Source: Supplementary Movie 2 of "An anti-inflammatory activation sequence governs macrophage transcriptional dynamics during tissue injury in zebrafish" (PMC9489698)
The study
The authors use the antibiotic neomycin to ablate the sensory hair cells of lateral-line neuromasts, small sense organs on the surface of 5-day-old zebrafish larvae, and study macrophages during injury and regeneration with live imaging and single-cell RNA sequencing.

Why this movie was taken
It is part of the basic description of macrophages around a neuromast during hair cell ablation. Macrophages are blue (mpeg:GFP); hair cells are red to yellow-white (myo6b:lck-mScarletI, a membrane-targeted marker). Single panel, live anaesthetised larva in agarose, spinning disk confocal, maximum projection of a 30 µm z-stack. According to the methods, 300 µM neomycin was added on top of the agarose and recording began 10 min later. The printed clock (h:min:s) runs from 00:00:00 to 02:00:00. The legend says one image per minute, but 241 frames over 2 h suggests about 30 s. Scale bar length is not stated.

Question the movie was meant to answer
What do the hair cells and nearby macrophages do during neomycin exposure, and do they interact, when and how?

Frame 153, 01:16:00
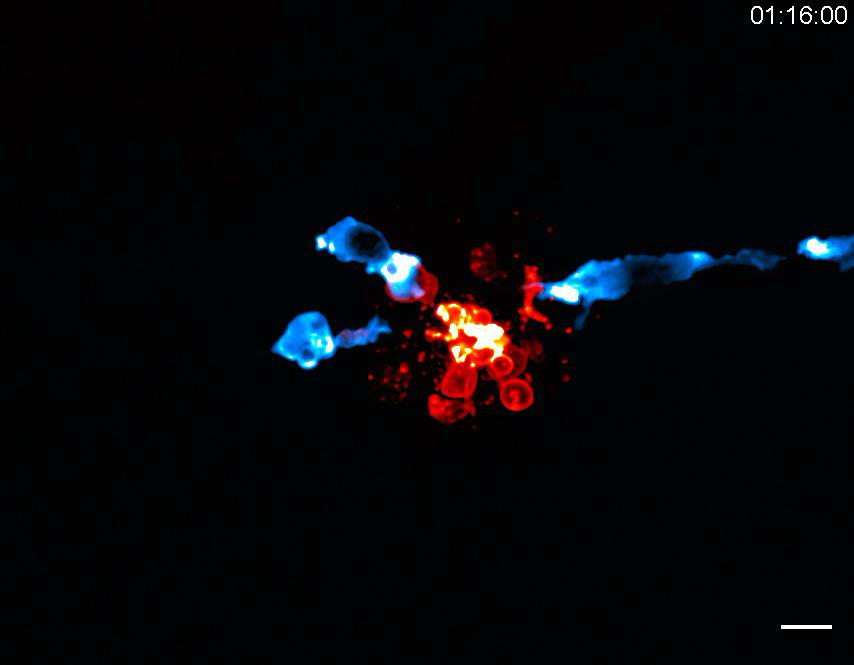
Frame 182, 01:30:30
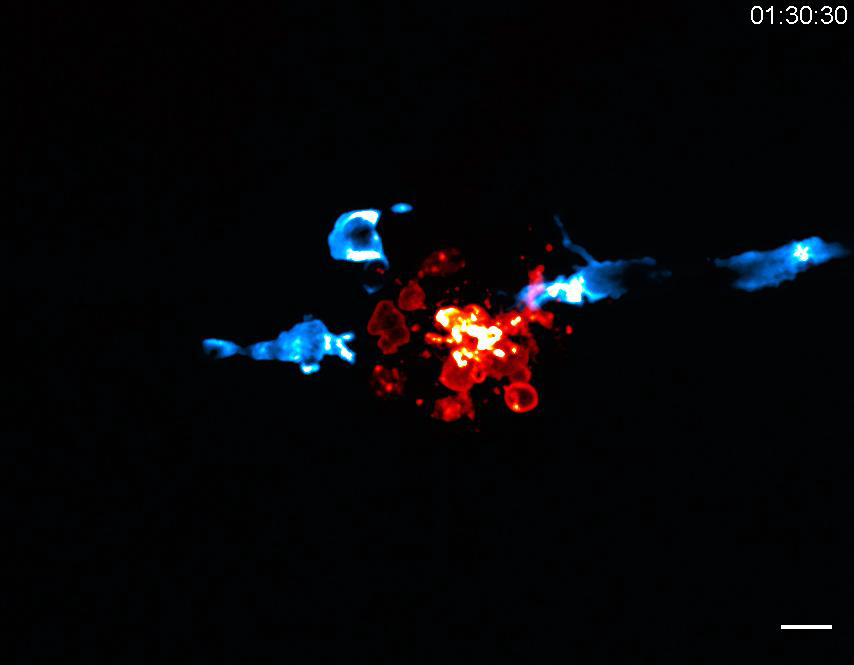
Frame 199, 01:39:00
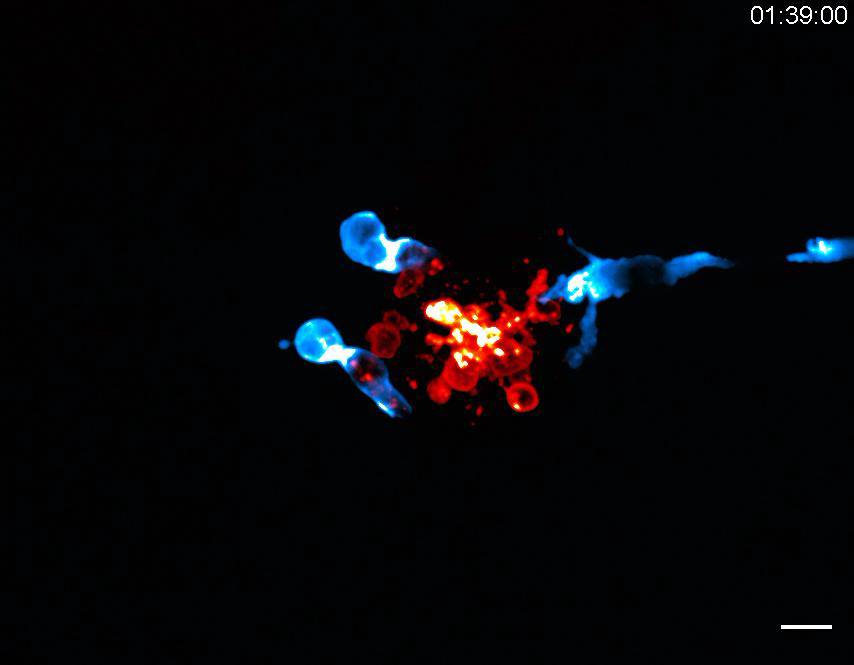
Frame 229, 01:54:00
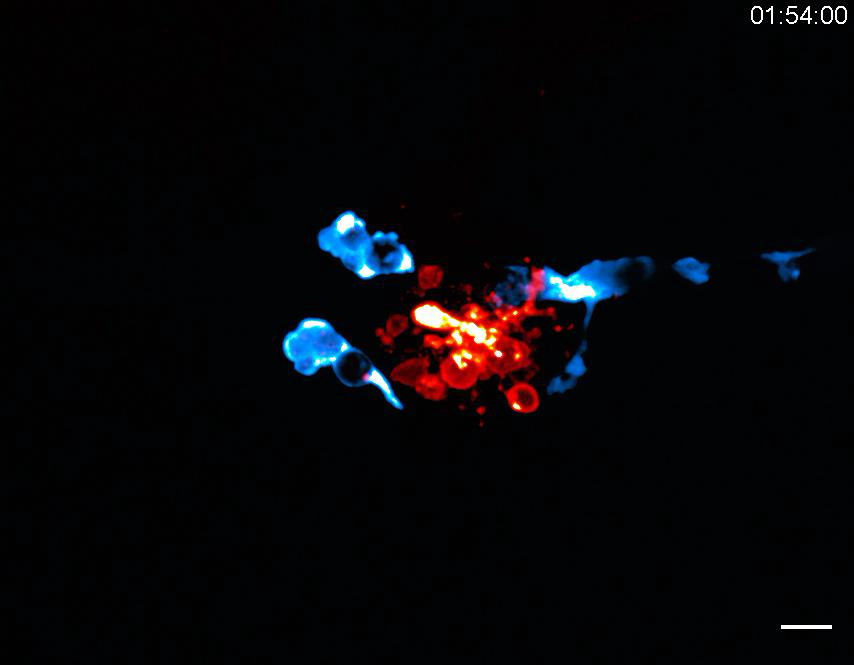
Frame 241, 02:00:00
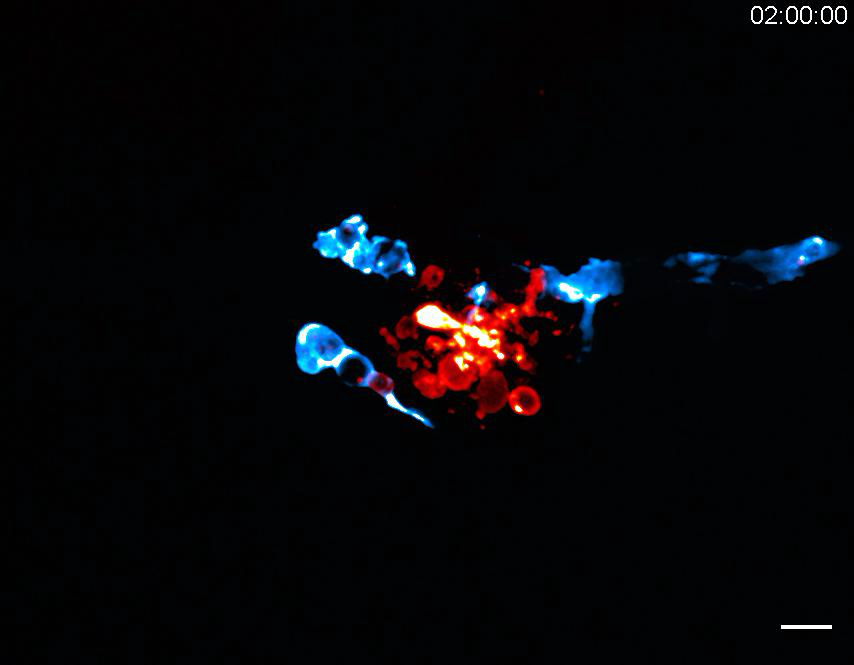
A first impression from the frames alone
Feeding macrophages take a body-neck-sac shape, as if reaching through a fixed narrow opening. Seen in frames: both cells form a rounded body outside, a GFP-dense neck and a thin-walled cargo sac toward the rosette. At 01:42:30 the nearest cell shows body, sac and a small distal bulb in a row; by 01:46 this has become one sphere, and a neck returns by 01:49:30. The companion already showed a similar waist at 01:05-01:12. By eye, necks recur in roughly the same places. Inference: macrophages may feed through small holes in the basement membrane or between support cells, with the body staying outside. A contractile ring or cargo pushing cytoplasm aside could give the same shape.

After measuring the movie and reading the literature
Waisted shape in two feeding macrophages
While clearing dying sensory cells in zebrafish skin, two scavenger cells took on a body-waist-sac shape, but the waist clearly stayed put while the body shifted in only one short spell of one cell, so the idea that they feed through fixed holes is untested.

The test this idea most needs, a labelled border or basement membrane at the waist in z-resolved images, cannot be run on this movie. The position test that can be run came out positive in only 1 of 7 windows.

What is seen is clear. Both named macrophages repeatedly form a rounded body, a waist and a thin-walled cargo sac facing the dying hair cells. It is not drift or repeated frames.

If the waist marks a hole in tissue, it should stay still when the cell shifts. In the lower cell, for frames 199-209, it does: the waist varies by 0.5 px (SD) while the body's widest point varies by 3.1 and its rear by 4.2. Widening that window to start at frame 195 removes the separation: the waist then follows the body (r=0.68). After the sac is withdrawn and a new arm extends, a waist appears in 17 of 24 frames at 31-47 px, close to the old 35-36 but spread by 4.5 px. In the upper cell the waist moves with the cell from 27 to 52 px (r=0.90), later sitting between two vacuoles.

Cargo gives one case each way. In the lower cell, cargo lies on both sides of the waist at frame 209 and then rounds up in the body. In the upper cell, a vacuole crosses the earlier waist site without narrowing. The lower cell's waist also widens from about 18 to 39 px, so any opening must stretch.

Movie 4 outlines the organ. One macrophage keeps its body outside with sacs inside. In 7 frames (10-16) its border crossing varies by 3.0 degrees against 10.5 for the outside body; over all 16 frames, 9-24, it varies more than the body, 13.0 against 8.9, because two frames show a crossing elsewhere. This is suggestive, in one cell.

The simplest reading for the two cells together is that large phagosomes make waists in a cell that reaches and hauls cargo back, as zebrafish microglia do at branch tips. A contractile ring or bending in z remains possible. An opening at the organ's edge remains possible for the lower cell.

The source paper counts macrophages inside and around neuromasts; Fig. 1, the searched text, supplement and review file do not describe this shape. What is left as new is modest: wide, waisted feeding arms at a neuromast, with one short stationary spell. Shape is confirmed; the fixed opening is untested, and I give the novel reading 0.17.

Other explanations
1. Stretchable, persistent opening at the organ's edge, body outside: about 35% for M1 in frames 199-209, about 10% as the cause for both cells. For: M1 199-209; M1 cargo bilobed at frame 209; Movie 4, where the lower macrophage's border crossing in frames 10-16 has SD 3.0 degrees against 10.5 for its outside body, r -0.20, n=7. Against: 6 of 7 windows; M2; and Movie 4 over all 16 frames 9-24 has crossing SD 13.0 against body SD 8.9. That larger spread comes from frames 18-19 (58-62 degrees); the other 14 frames lie at 91-103, with slow drift 91 to 99 in frames 10-15. Frame 17 has only 11 border pixels.
2. Contractile ring or cup closure: about 20%, may coexist. For: known target constriction and release in cultured macrophages, and M2 drops a partly covered hair cell around frames 149-157. Against: the M1 waist lies between body and sac, not at a cup rim. No actin or myosin label; untestable here.
3. Bending in z seen in projection: about 10%. Cannot be excluded without slices.
4. Drift, repeats: excluded for the shape. Clipping (845-1068 saturated pixels in the region) means 'GFP-dense' cannot be quantified.

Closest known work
Nearest: PMC9674339 (opened): zebrafish microglia form phagosomes at branch tips and transport them to the cell body. Same: reach, engulf at a distance, haul back. Left as new: the setting (neuromast), very wide sacs, and one short stationary waist.
PMC7820375 (opened): same neomycin lateral-line setting, pseudopodial processes contact hair cells, debris internalised; no waist or crossing point in the passages read.
PMC7262594 (opened): Drosophila macrophages under spatial constraint draw debris in with filopods; thin filopods, no wide sac.
PMC6581915 (opened): zebrafish macrophages squeeze whole through pre-existing small holes in the skin basement-membrane zone; not feeding with the body left outside.
PMC8585483 (opened): target constriction, partial eating, release; cultured cells.
PMC9285731 (opened): macrophages squeeze between interneuromast and Schwann cells.

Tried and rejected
First neck finder failed on thin sacs and cut M2 at the mask edge, not used. My earlier draft called the M1 waist fixed from frames 199-209 and its return 'at the same place'; the waist-against-body test weakened this, and the probability was lowered. 'Both necks recur in the same places' rejected: M2 moves. GFP density in the neck not measured (clipped). Movie 3 rejected as replicate. Movie 4 result depends on a red-outline mask and a 45-125 degree sector that truncates the outside body at 45 degrees in some frames.

